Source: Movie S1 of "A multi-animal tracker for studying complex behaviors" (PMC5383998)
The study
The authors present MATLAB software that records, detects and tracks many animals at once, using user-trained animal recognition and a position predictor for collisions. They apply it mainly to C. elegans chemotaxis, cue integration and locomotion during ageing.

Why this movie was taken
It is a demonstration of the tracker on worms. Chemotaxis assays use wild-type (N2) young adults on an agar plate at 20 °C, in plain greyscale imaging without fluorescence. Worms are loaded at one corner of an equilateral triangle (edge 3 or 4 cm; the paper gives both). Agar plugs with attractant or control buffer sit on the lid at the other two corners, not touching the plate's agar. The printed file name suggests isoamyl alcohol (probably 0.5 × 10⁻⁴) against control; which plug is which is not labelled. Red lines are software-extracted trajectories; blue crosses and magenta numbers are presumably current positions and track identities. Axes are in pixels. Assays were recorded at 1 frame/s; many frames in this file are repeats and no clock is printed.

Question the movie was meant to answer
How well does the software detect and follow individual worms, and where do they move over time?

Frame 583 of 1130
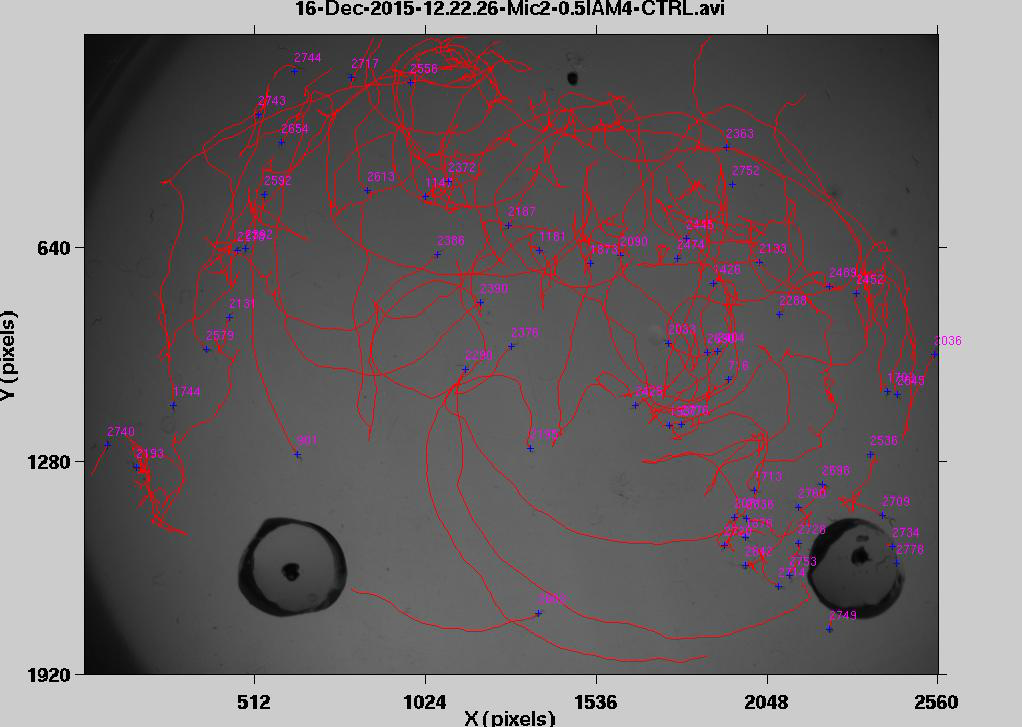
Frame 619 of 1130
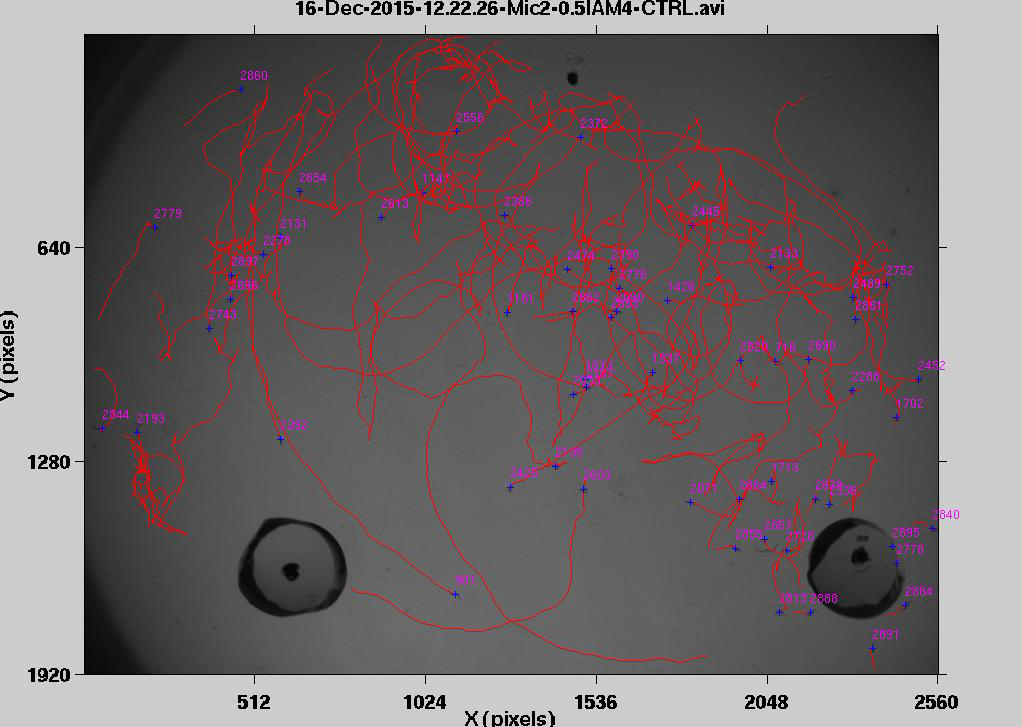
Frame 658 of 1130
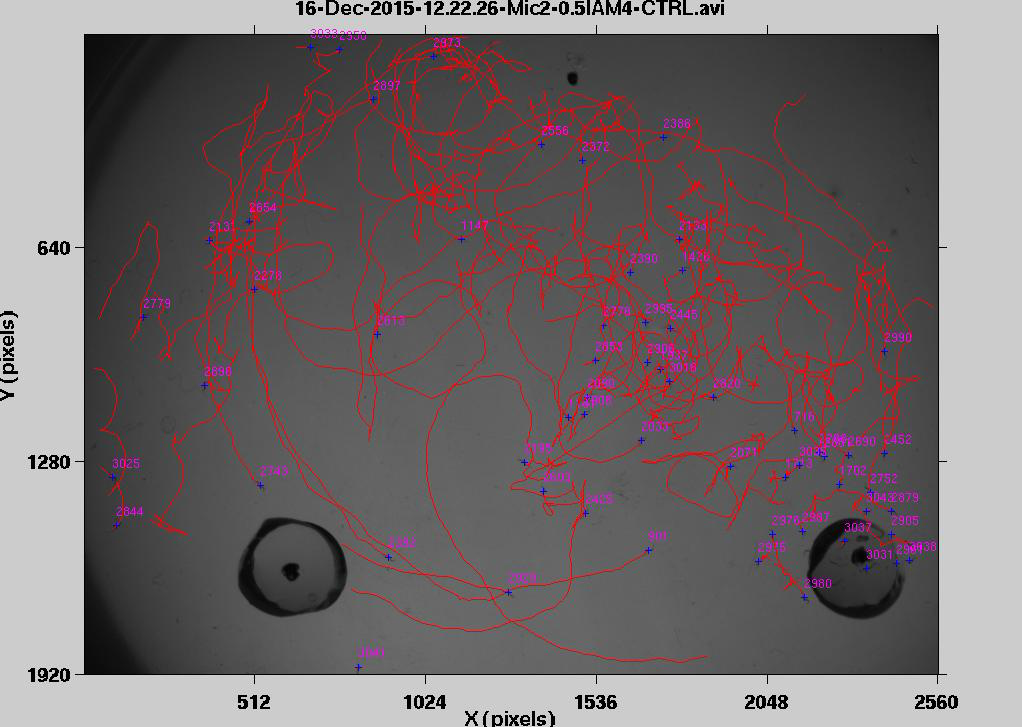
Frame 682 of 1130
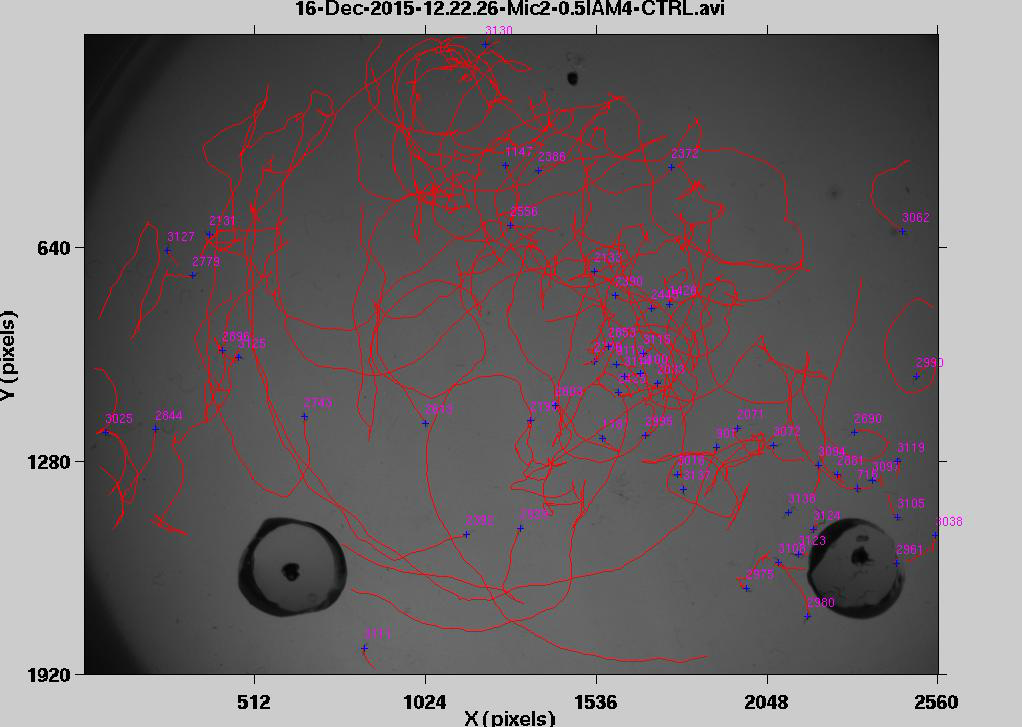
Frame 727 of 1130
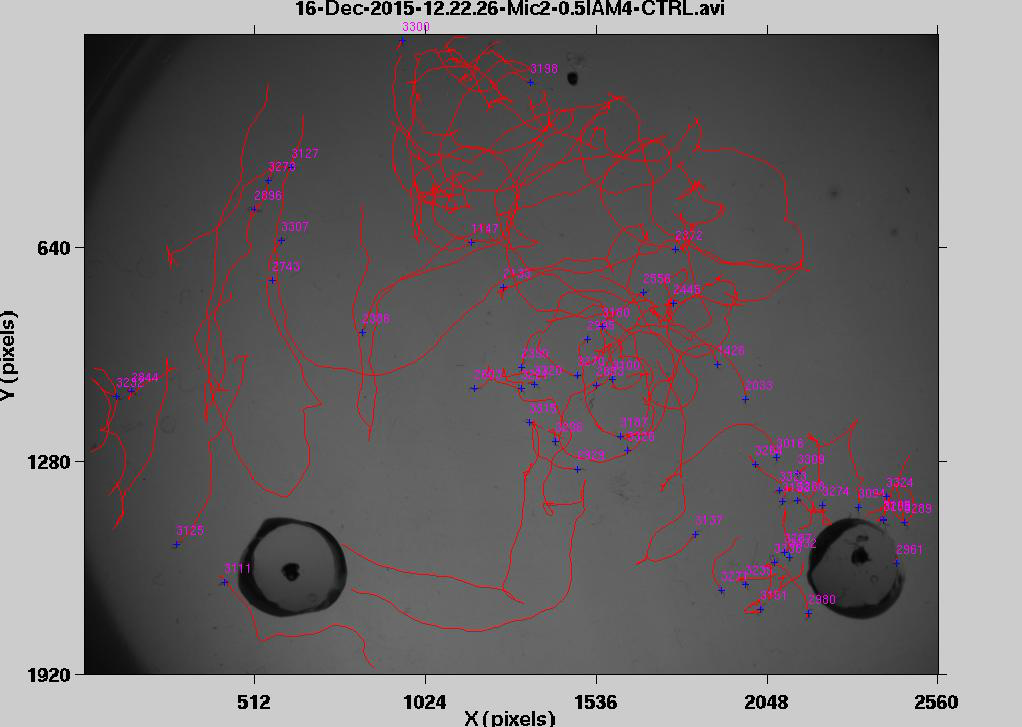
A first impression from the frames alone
One worm (tag 2603) passes under the non-favoured plug, joins the mid-plate group and stays there for about 400 frames. Seen: a track leaving the far rim of the non-favoured plug stays drawn in most sheets from about 548 to 1099, and the tag read as 2603 (sometimes 2803 because the print is small) is within or beside the mid-plate group from about 677 to 1099. Both are absent at 1129, as expected if they belong to one continuous identity. The notes could not follow individual mid-plate stays, but this worm appears to give one: it kept moving and turning without entering the nearby favoured cluster. Inference: mid-plate may be a long-lived behavioural state or a locally retaining place, not just a corridor of passing worms. Weak odour sensitivity, AWC adaptation or contact with neighbours could each explain it.

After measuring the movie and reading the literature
A worm label circles mid-plate, ignoring nearby odour
On one plate, a worm tag that appeared as an animal came out from under the less-visited plug then circled for about 490 frames in a mid-plate area that worms left about twice as slowly as free wandering predicts, but this one stay could be chance and the tag may have changed bodies in contacts.

Two tests that this finding needs could not be run: following the animal's body in raw video, and the same count on a plate without odour. What follows is one tag on one plate.

A worm body is visible through the left, less visited plug at frames 525-531, comes out at its lower right at 539, and receives tag 2603 at 541. The tag runs along the lower plate, turns up, and from about 605 to 1099 stays within 150 pixels of mid-plate, close to 490 frames. It keeps crawling and never nears the favoured plug. When the label ends, between 1099 and 1101, its drawn trail disappears, and the shape matches the path read from the tags. The first reader saw the label correctly and underestimated the stay.

Whether it is one animal is uncertain. The label meets others closely at least five times, and at 849-851 three markers pile up while other tags change. The paper reports both worms correctly resolved in 55% of collisions. I saw no definite swap, but give even odds on at least one.

For this label alone the stay means little. Walks rebuilt from its own steps are as compact about one time in ten. Its sharp-turn rate is ordinary, and its curving toward the group's centre is not significant. Odour insensitivity or adaptation is untested.

The place is more interesting. About 18 tags occupy mid-plate from 641 onward. My first estimate, that worms left three times more slowly than unbiased walkers, was inflated; a method less sensitive to broken tracks gives 2.3 (1.85-2.95). Simulated unbiased walkers gave 0.8-1.2, the same place early gave 0.54, and none of 143 late circles elsewhere exceeded 1.32. Circles near the source scored as high or higher, so the measure works. How worms are held is unknown. Outbound sharp turns are not commoner, unlike at the source, and gradual curving back is largely reproduced by rotating the tracks. A fading droplet and a smudge are off-centre.

The paper does not discuss this group. Its Fig. 3d plots high occupancy through mid-plate with an outline like my map, and Figs 4 and 6 and S3-S4 show pooled turning and attraction only. A preprint describes worms leaving isoamyl alcohol after reaching it; 2603 was not seen to reach it. Local search in a weak odour field, by one worm or several under one tag, is the simplest account. I score it low.

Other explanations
1. Label relay: two or more bodies share the tag. FOR: at least 5 close contacts; the paper reports both worms correctly resolved in only 55% of collisions and one in 44%. AGAINST: no definite swap was seen. At least one swap: about 50%. Group retention would stand.
2. Pure chance. FOR: 5-10% of matched walks are as compact, and the example was picked for persistence. AGAINST: the group ratio. About 25% for the label alone, under 10% for the group.
3. Individual state (odour insensitivity, AWC adaptation). FOR: never nears the source. AGAINST: ordinary turn rate and no strikingly different speed; never seen at the source. Untested. About 15%.
4. Worm-to-worm attraction or a deposited trace. FOR: about 18 tags are held while worms enter and leave on all sides. AGAINST: worms spread over the area and keep moving. Untested. About 15%.
5. A physical mark. FOR: a droplet near (655,335) fades at 541-601, as the group forms. AGAINST: droplet and smudge (620,490) are off the late density peaks (530-620, 360-410); tracks cross the droplet's image. About 5%.
6. Dust or condensation tracked as a worm: rejected; the body is visible and keeps moving.
Shares overlap and need not add to 100%.

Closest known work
Nearest opened, same assay: PMC5383998 (source). Same: probable pooled mid-plate occupancy (Fig. 3d), more turning in weak odour (Fig. 4). Left as new: the time course (group from about 560-640 on), the residence ratio, and one label's long stay.
Nearest opened elsewhere: PMC13370458 (bioRxiv 2026, passages): without anaesthetic, a subset of worms lies away from isoamyl alcohol and 31/50 leave after approaching, with fewer sharp turns. Same: odour, N2, worms away from the source. Differs: 2603 was never seen to reach the source, turns at an ordinary rate and stays in one area.
Search abstracts only, not opened: PMC4445038 and PMC8354456 (starved L1 aggregation; these are adults within minutes, with no dense clump) and PMC13252393 (networks of thousands beside food).
Four searches found no paper on residence in a mid-plate zone between two plugs.

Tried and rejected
Nearest-neighbour linking jumped worms near 807; replaced by tag tracking. A first three-digit template was ambiguous. The first residence ratio, 3.2, was lowered to 2.3 by a method less sensitive to broken tracks. More outbound reversals mid-plate: not found, though the same measure finds them at the source. 2603's own curving: not significant. Curving of the other worms: largely given by rotated tracks. Arrival mainly from the source: no, worms enter and leave on all sides. Droplet or smudge as gathering point: off-centre. Repeated frames: every kept frame differs from the last, but every second file frame was not available. Could not be run: a body-swap check on raw video, and a control-only plate.

